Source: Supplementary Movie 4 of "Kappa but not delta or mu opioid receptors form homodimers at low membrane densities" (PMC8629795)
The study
The authors use live-cell fluorescence imaging to ask whether delta, kappa and mu opioid receptors pair up in the plasma membrane, and how this depends on receptor density.

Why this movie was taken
It is one of the PhotoGate recordings. A CHO cell with many receptors co-expresses one opioid receptor in two versions, tagged with GFP (green) or with a SNAP-tag carrying an orange-red dye (red). The caption does not say which receptor; from file order it may be delta, but this is unsure. Before filming, a 10–15 µm area was bleached by laser, left 5–20 s for unbleached molecules to diffuse in, and ringed by further bleaching to limit their number. An iris then restricted illumination to the central area. Green and red spots are labelled receptors; yellow is where the two colours overlap. Single panel, printed clock, 30 to 1440 ms, about 30 ms per frame. Scale bar 2 µm.

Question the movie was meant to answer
Do green and red receptors move together or independently, and for how long do they overlap?

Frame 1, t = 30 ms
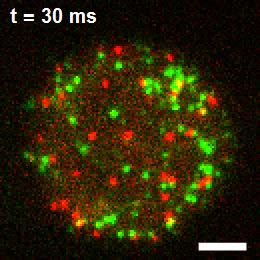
Opioid receptors are seven-helix membrane proteins that signal through Gi/o proteins and diffuse laterally in the plasma membrane, where they can collide and may briefly pair. This CHO cell carries one receptor type in two tagged versions, so a GFP receptor and a SNAP-dye receptor that stay together over many frames would point to a homodimer, or to a larger complex holding both. Receptors that merely pass within the optical blur, roughly a quarter of a micrometre, should separate within a few frames.

The membrane is now partly repopulated after bleaching. Well-separated receptors of both kinds are scattered through the middle of the patch, about 8–9 µm across, while the periphery is more crowded, as expected if unbleached receptors entered from the surrounding membrane. Bleached receptors are still present, so the true density is much higher than it looks, and pairs with a dark partner or two like tags escape two-colour detection.

Most central spots carry a single label. The two labels coincide mainly near the edge, including the crowded upper-right cluster, where chance overlap is most likely. A few more isolated double-labelled spots near the lower margin are better dimer candidates, but one frame cannot separate binding from proximity.

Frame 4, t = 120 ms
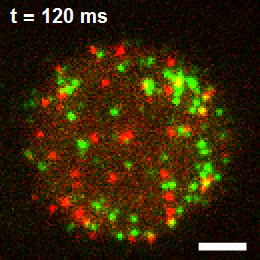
The receptors are making short, diffusive steps in the membrane, and some mixed-label contacts form or break within tens of milliseconds. Many isolated central receptors shift only about 0.2 µm or less in 90 ms, probably slowed by crowding, cytoskeletal barriers or bound partners.

Between two GFP receptors and their SNAP-labelled neighbours, toward the lower right, one SNAP receptor that overlaps at 30 ms is offset by about 0.3 µm at 60 ms. By 90 ms it is no longer distinct, having gone dark or merged with its SNAP neighbour, while the GFP receptors stay side by side, so that overlap was brief. Farther out, another GFP and SNAP receptor drift into partial overlap by 90 ms, and a neighbouring pair at the lower margin merges by 120 ms.

Other overlaps last all four frames, notably a nearly still spot beside the crowded cluster and one at the lower right margin. These could be dimers, but slow receptors stay close by chance too, so joint movement is needed. One central GFP receptor fades out by 120 ms, probably bleached or blinking.

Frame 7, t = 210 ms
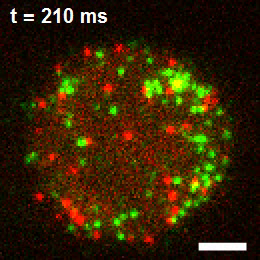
Diffusing receptors keep making and breaking contacts, but photobleaching or blinking now also ends some overlaps without proving separation. Left of centre, a SNAP receptor closes on a GFP receptor from about 0.55 to 0.3 µm by 180–210 ms, while another GFP receptor moves out from beside that partner. The two labels remain offset, so this is an encounter, not yet evidence of binding.

At the bottom margin, a double-labelled spot loses its GFP signal by 180 ms while its SNAP receptor barely moves; with no GFP receptor seen leaving, the tag probably went dark. GFP receptors between two SNAP receptors right of centre also dim, and lone central receptors of each kind disappear.

The bright mixed spot beside the crowded cluster resolves by 180 ms into several GFP receptors around a SNAP receptor, which argues against a simple dimer. The lower-right overlap persists to 210 ms, slightly offset, and remains a candidate for longer association.

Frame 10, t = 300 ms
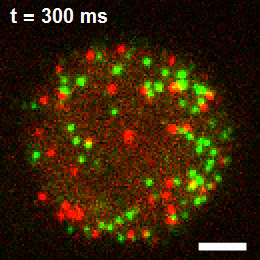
The receptors are still exchanging neighbours, and one encounter has now advanced to overlap. Left of centre, the bright GFP spot splits by 240 ms, so it held at least two receptors. One stays about 0.5 µm from the SNAP receptor, while the other moves from 0.2 µm to about 0.1 µm away by 270–300 ms. The SNAP receptor hardly moves, and a few frames of overlap do not establish binding.

In the upper-right group, a SNAP receptor overlaps GFP receptors at 240–270 ms, then lies mostly beside them as the group opens out. Just below, a nearly still overlap that had lasted since 30 ms is gone by 240 ms, with the nearest GFP spot about 0.4 µm away; whether its partner left or went dark is unclear. The neighbouring mixed cluster also loses much of its overlap, which favours brief contacts in a crowded patch over stable dimers.

GFP signal has returned between the nearly stationary SNAP receptors right of centre and within a double-labelled spot at the bottom margin. Blinking tags or newly arrived receptors could explain both, so the earlier losses need not be bleaching. Overlaps at the lower right persist, but with little shared movement to test binding.

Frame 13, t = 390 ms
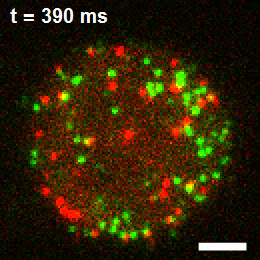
Receptors keep trading partners in the membrane, but two overlaps now outlast their surroundings. At the lower right, GFP receptors that had crowded the mixed spot disperse or go dark, leaving it largely isolated by 390 ms with both labels present, slightly offset. Its survival makes chance crowding less likely, and a dimer or larger complex more plausible, although it has moved too little to show joint diffusion. Left of centre, the new overlap also lasts to 390 ms. Its GFP dims at 360 ms and returns, as does a neighbouring GFP spot at 330 ms, probably blinking rather than repeated unbinding.

Right of centre, the outer SNAP receptor overlaps a GFP receptor at 330 ms, then ends about 0.4 µm away from the nearest GFP spot by 390 ms, the behaviour expected of a brief contact. Conversely, at the upper left a SNAP receptor and a GFP receptor go from adjacent to largely overlapping.

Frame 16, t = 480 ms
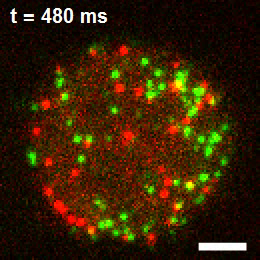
The receptors' two longest isolated overlaps now begin to differ. At the lower right, GFP and SNAP receptors coincide at 420 ms, shift about 0.2 µm apart at 450 ms and coincide again at 480 ms. That return fits a loose complex, two receptors confined in one small membrane domain, or localisation noise, and the pair has still travelled too little to show joint diffusion. Left of centre, the labels overlap through 450 ms, about 150 ms after first coinciding, but are offset by 0.15–0.2 µm at 480 ms. This may be the start of separation.

The upper-left overlap fades mainly in its SNAP signal, with no SNAP receptor seen leaving, so dye blinking or bleaching is likelier than unbinding. Right of centre, the outer SNAP receptor has not rejoined its former GFP neighbour. The central SNAP receptor also stays nearly still with no GFP partner visible, so slow motion alone is weak evidence for pairing.

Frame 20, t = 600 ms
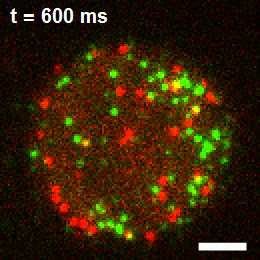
The receptors now show the clearest shared movement so far, alongside contacts that exchange. At the lower right, the SNAP receptor moves about 0.4 µm from 480 to 570 ms and a GFP spot accompanies it over about 0.35 µm, staying within about 0.2 µm. A dimer or larger complex would do this. Yet from 510 ms the GFP signal stretches, one GFP receptor ends up behind and another closes in, so the partner beside the SNAP receptor at 600 ms may be a different one.

Left of centre, the labels are still offset by nearly 0.2 µm at 510 ms but coincide from 540 to 600 ms, so that offset was not a lasting separation. They have stayed close for about 300 ms, longer than a passing collision should last, but barely travel, which shared confinement would also explain.

Below the lower-right pair, another mixed spot comes apart by 570–600 ms, its labels about 0.3 µm apart. New overlaps form at the bottom margin and within the upper-right group. The central SNAP spot stretches into two lobes, so it probably held two SNAP receptors, a same-label neighbour that two-colour overlap misses.

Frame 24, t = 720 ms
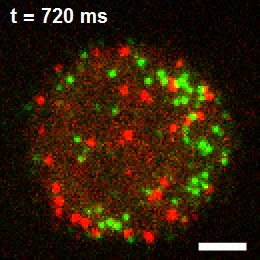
The receptors have now lost several of their longest or clearest overlaps, favouring transient contact over stable pairing. Left of centre, the association ends after about 300–330 ms: a dimming GFP spot lies about 0.2, 0.3 and then 0.4 µm from the SNAP receptor at 630, 660 and 690 ms. By 720 ms the SNAP receptor stands alone, within about 0.15 µm of where the overlap began. The stepwise retreat makes unbinding likely, although the faint GFP could be another receptor and bleaching of the partner remains possible.

Near the upper-right group, a double-labelled spot resolves more convincingly. Its labels coincide until 630 ms, are offset at 660 ms and lie about 0.3 µm apart at 690 ms, within a line of alternating GFP and SNAP receptors probably held close by crowding or shared confinement. The bottom-margin overlap likewise parts by 720 ms, having lasted from about 510 to 660 ms.

Right of centre, a SNAP receptor comes within about 0.2 µm of GFP at 660 ms but is 0.3 µm away at 690 ms. At the lower right, the SNAP signal of the pair that moved together disappears by 630 ms, by dye loss or movement unresolved, so their joint path cannot be followed further.

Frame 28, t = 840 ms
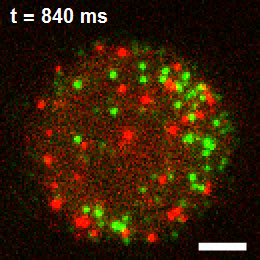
The receptors are mostly remaining neighbours without settling into pairs. Left of centre, the SNAP receptor freed at the end of the long association now moves without a visible GFP partner. It shifts about 0.3 µm toward a nearly still GFP receptor, closing the gap from roughly 0.6 to 0.4 µm without overlapping. That fits independent diffusion, though a bleached partner could travel unseen.

Right of centre, two SNAP receptors flank one GFP receptor throughout. The outer one lies about 0.45 µm away at 750–780 ms, comes within roughly 0.2 µm at 810 ms and is almost 0.4 µm away at 840 ms, so crowding or a shared membrane compartment probably keeps the three together. At the upper-right edge, a double-labelled spot, together since 660 ms, still overlaps at 840 ms, its labels about 0.1 µm apart. It is another candidate for longer contact, but in a crowded place.

Inside the lower-right margin, a bright SNAP spot vanishes by 750 ms with no departure seen, so dye loss is likely. At the lower left, two SNAP receptors merge within the blur, possibly a same-label contact.

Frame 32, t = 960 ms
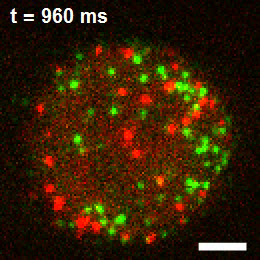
The receptors are still diffusing largely one by one, with contacts in the crowded patch loosening within tens of milliseconds. At the upper-right edge, the labels together since 660 ms still partly overlap at 870 ms but lie about 0.3 µm apart from 900 to 960 ms, ending a contact of roughly 200 ms; crowding makes partner identity uncertain. Near the top, a GFP receptor leaves its GFP neighbour and closes on a SNAP receptor from about 1 to 0.5 µm without overlapping.

Right of centre, the GFP signal between two SNAP receptors disappears at 870 ms, returns at 900–930 ms and is absent at 960 ms. Blinking or brief excursions fit better than repeated unbinding. A mixed spot just beyond the outer SNAP receptor persists from 900 to 960 ms, too briefly to establish pairing.

Left of centre, the freed SNAP receptor fades by 900 ms without joining its GFP neighbour. Below the central SNAP spot, another SNAP receptor becomes clear by 930 ms, either released from that spot or recovering from a dark state.

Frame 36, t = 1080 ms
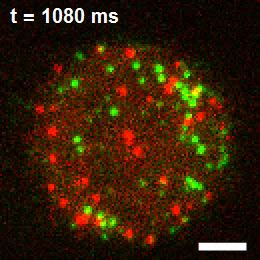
The receptors continue to exchange neighbours, and none of the new overlaps yet looks like a pair travelling together. In the upper-right group, a SNAP receptor overlaps GFP receptors from 990 to 1080 ms, but several GFP receptors surround it, so crowding could explain it. Just below, a SNAP receptor moves from about 0.3 to 0.5 µm from its GFP neighbour by 1080 ms. Right of centre, the inner SNAP receptor disappears after 1050 ms, probably through dye loss, while the outer one has GFP signal below it at 1050 ms and mainly above it at 1080 ms.

The more isolated mixed spot below centre loses much of its GFP signal at 1020 ms and partly regains it, probably by blinking; it barely moves. At the upper-left margin, a SNAP receptor that carried GFP signal at 870–930 ms lacks it at 990 ms and regains it by 1050 ms, with no partner seen approaching, which also fits blinking.

At the lower left, the bright SNAP spot splits in two at 1050 ms, supporting two receptors in brief same-label proximity.

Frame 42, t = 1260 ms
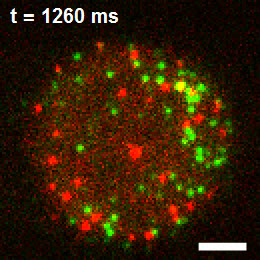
The receptors continue to meet and separate, and a new overlap arises by one receptor moving onto another rather than by two travelling together. In the upper-right group, a SNAP receptor approaches a GFP receptor from about 0.25 µm away at 1140 ms and coincides with it at 1230–1260 ms, having moved about 0.3 µm while another SNAP receptor stays behind. The GFP receptor stays within about 0.1 µm of its place. The contact could be the start of binding, but without shared movement crowding or a chance crossing explains it as well.

The isolated mixed spot below centre resolves the other way: its labels sit side by side from 1170 ms and are about 0.4 µm apart at 1260 ms, so this pairing was loose or only proximity. At the lower left, a SNAP receptor likewise parts from its GFP neighbours, ending about 0.5 µm from the nearest.

Near the centre, the upper SNAP spot stretches toward its lower SNAP neighbour, and by 1200 ms only one spot remains, later broadened. A same-label encounter is likely, but dye loss from the upper one is not excluded.

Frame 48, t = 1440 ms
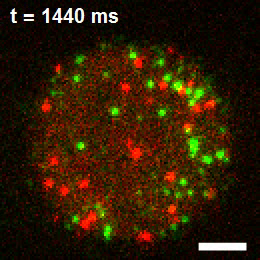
The receptors end the recording still exchanging neighbours, and the upper-right contact has come apart. The SNAP receptor coincides with the GFP receptor until about 1320 ms, continues past it to almost 0.4 µm at 1380 ms, and lies about 0.3 µm away at 1440 ms, while the GFP receptor stays almost in place. The labels were within 0.2 µm for only about 120–150 ms, which fits a receptor passing a slow neighbour better than a dimer diffusing as one, although crowding leaves some doubt over identities.

Just below, a SNAP receptor and a GFP receptor stay side by side from 1290 ms and largely overlap at 1440 ms, while other GFP receptors draw away. That contact could be pairing, but the movie ends before its lifetime can be judged.

Near the centre, two SNAP spots separate again to about 0.5 µm, making a same-label encounter likelier than dye loss. Several central receptors remain alone. Overall, mostly independent diffusion with contacts of tens to about 300 ms fits best, though dark partners and blinking limit lifetime estimates.

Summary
Opioid receptors diffuse laterally in the plasma membrane, so GFP- and SNAP-tagged copies of one receptor can meet, remain neighbours or bind. Throughout the recording the receptors mostly took short, separate steps, with more crowding at the patch margin than in its centre. Mixed contacts formed and broke from the first frames (30–120 ms). Left of centre, a GFP receptor reached a SNAP receptor at 240–300 ms and stayed close, with brief offsets, until about 600–630 ms; by 720 ms the SNAP receptor was alone. At the lower right, a SNAP and a GFP spot overlapped from about 300 ms and moved together by roughly 0.35 µm at 480–570 ms, before the SNAP signal vanished by 630 ms. In the upper-right group, a SNAP receptor moved onto a nearly still GFP receptor, coincided with it until about 1320 ms and passed beyond it. Tags also blinked or went dark, so some overlaps ended without proving separation. Unseen bleached receptors make the true density higher than it appears.

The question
The movie answers this partly. GFP and SNAP receptors mostly move independently. About 11% of SNAP spots have a GFP spot within 0.2 µm, against about 10% expected from the same local crowding, and these contacts last about 60 ms on average, no longer than chance ones. In another opioid receptor recording of this study the same count gave about 25% against 8%, so it can reveal an excess; in the transmembrane-control recording it gave 11% against 10%. The longest contacts last about 300 ms. The one left of centre (300 to 600–630 ms) barely travels, so shared confinement could explain it. The one at the lower right gives the best hint of joint movement, but other GFP receptors crowd around it and its partner may have changed. No pair stays visibly together throughout. These results favour transient, largely chance contact over stable dimers, but blinking, dark partners and same-label pairs prevent a firm lifetime or dimer fraction.

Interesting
A lone GFP receptor above the centre stays in place from 30 to 1440 ms, within about 0.03 µm. It could be held by cytoskeleton, a clathrin-coated structure or contact with the glass. I am confident it is immobile, not why; in other work about a fifth of mu receptors in CHO cells were virtually immobile (PMC7125027). Imaging clathrin alongside, or disrupting actin, would test this.

SNAP receptors outnumber GFP receptors at the lower-left margin and GFP receptors dominate the right margin in every frame. Local delivery or retention could cause this, but so could uneven bleaching or labelling. The pattern is clear, its cause uncertain. Swapping tags and mapping both receptors before bleaching would help.

In the upper-right group, SNAP and GFP receptors keep clustering although individual contacts change. This could be a membrane compartment that raises encounter rates, or a fold or simply a crowded supply from outside the patch. Another recording of this study, of a different patch, is also most crowded on this side, which makes an uneven bleaching gate more likely. I am moderately sure of the clustering only. Faster tracking with a neutral membrane marker, compared with simulated free diffusion, would distinguish these.

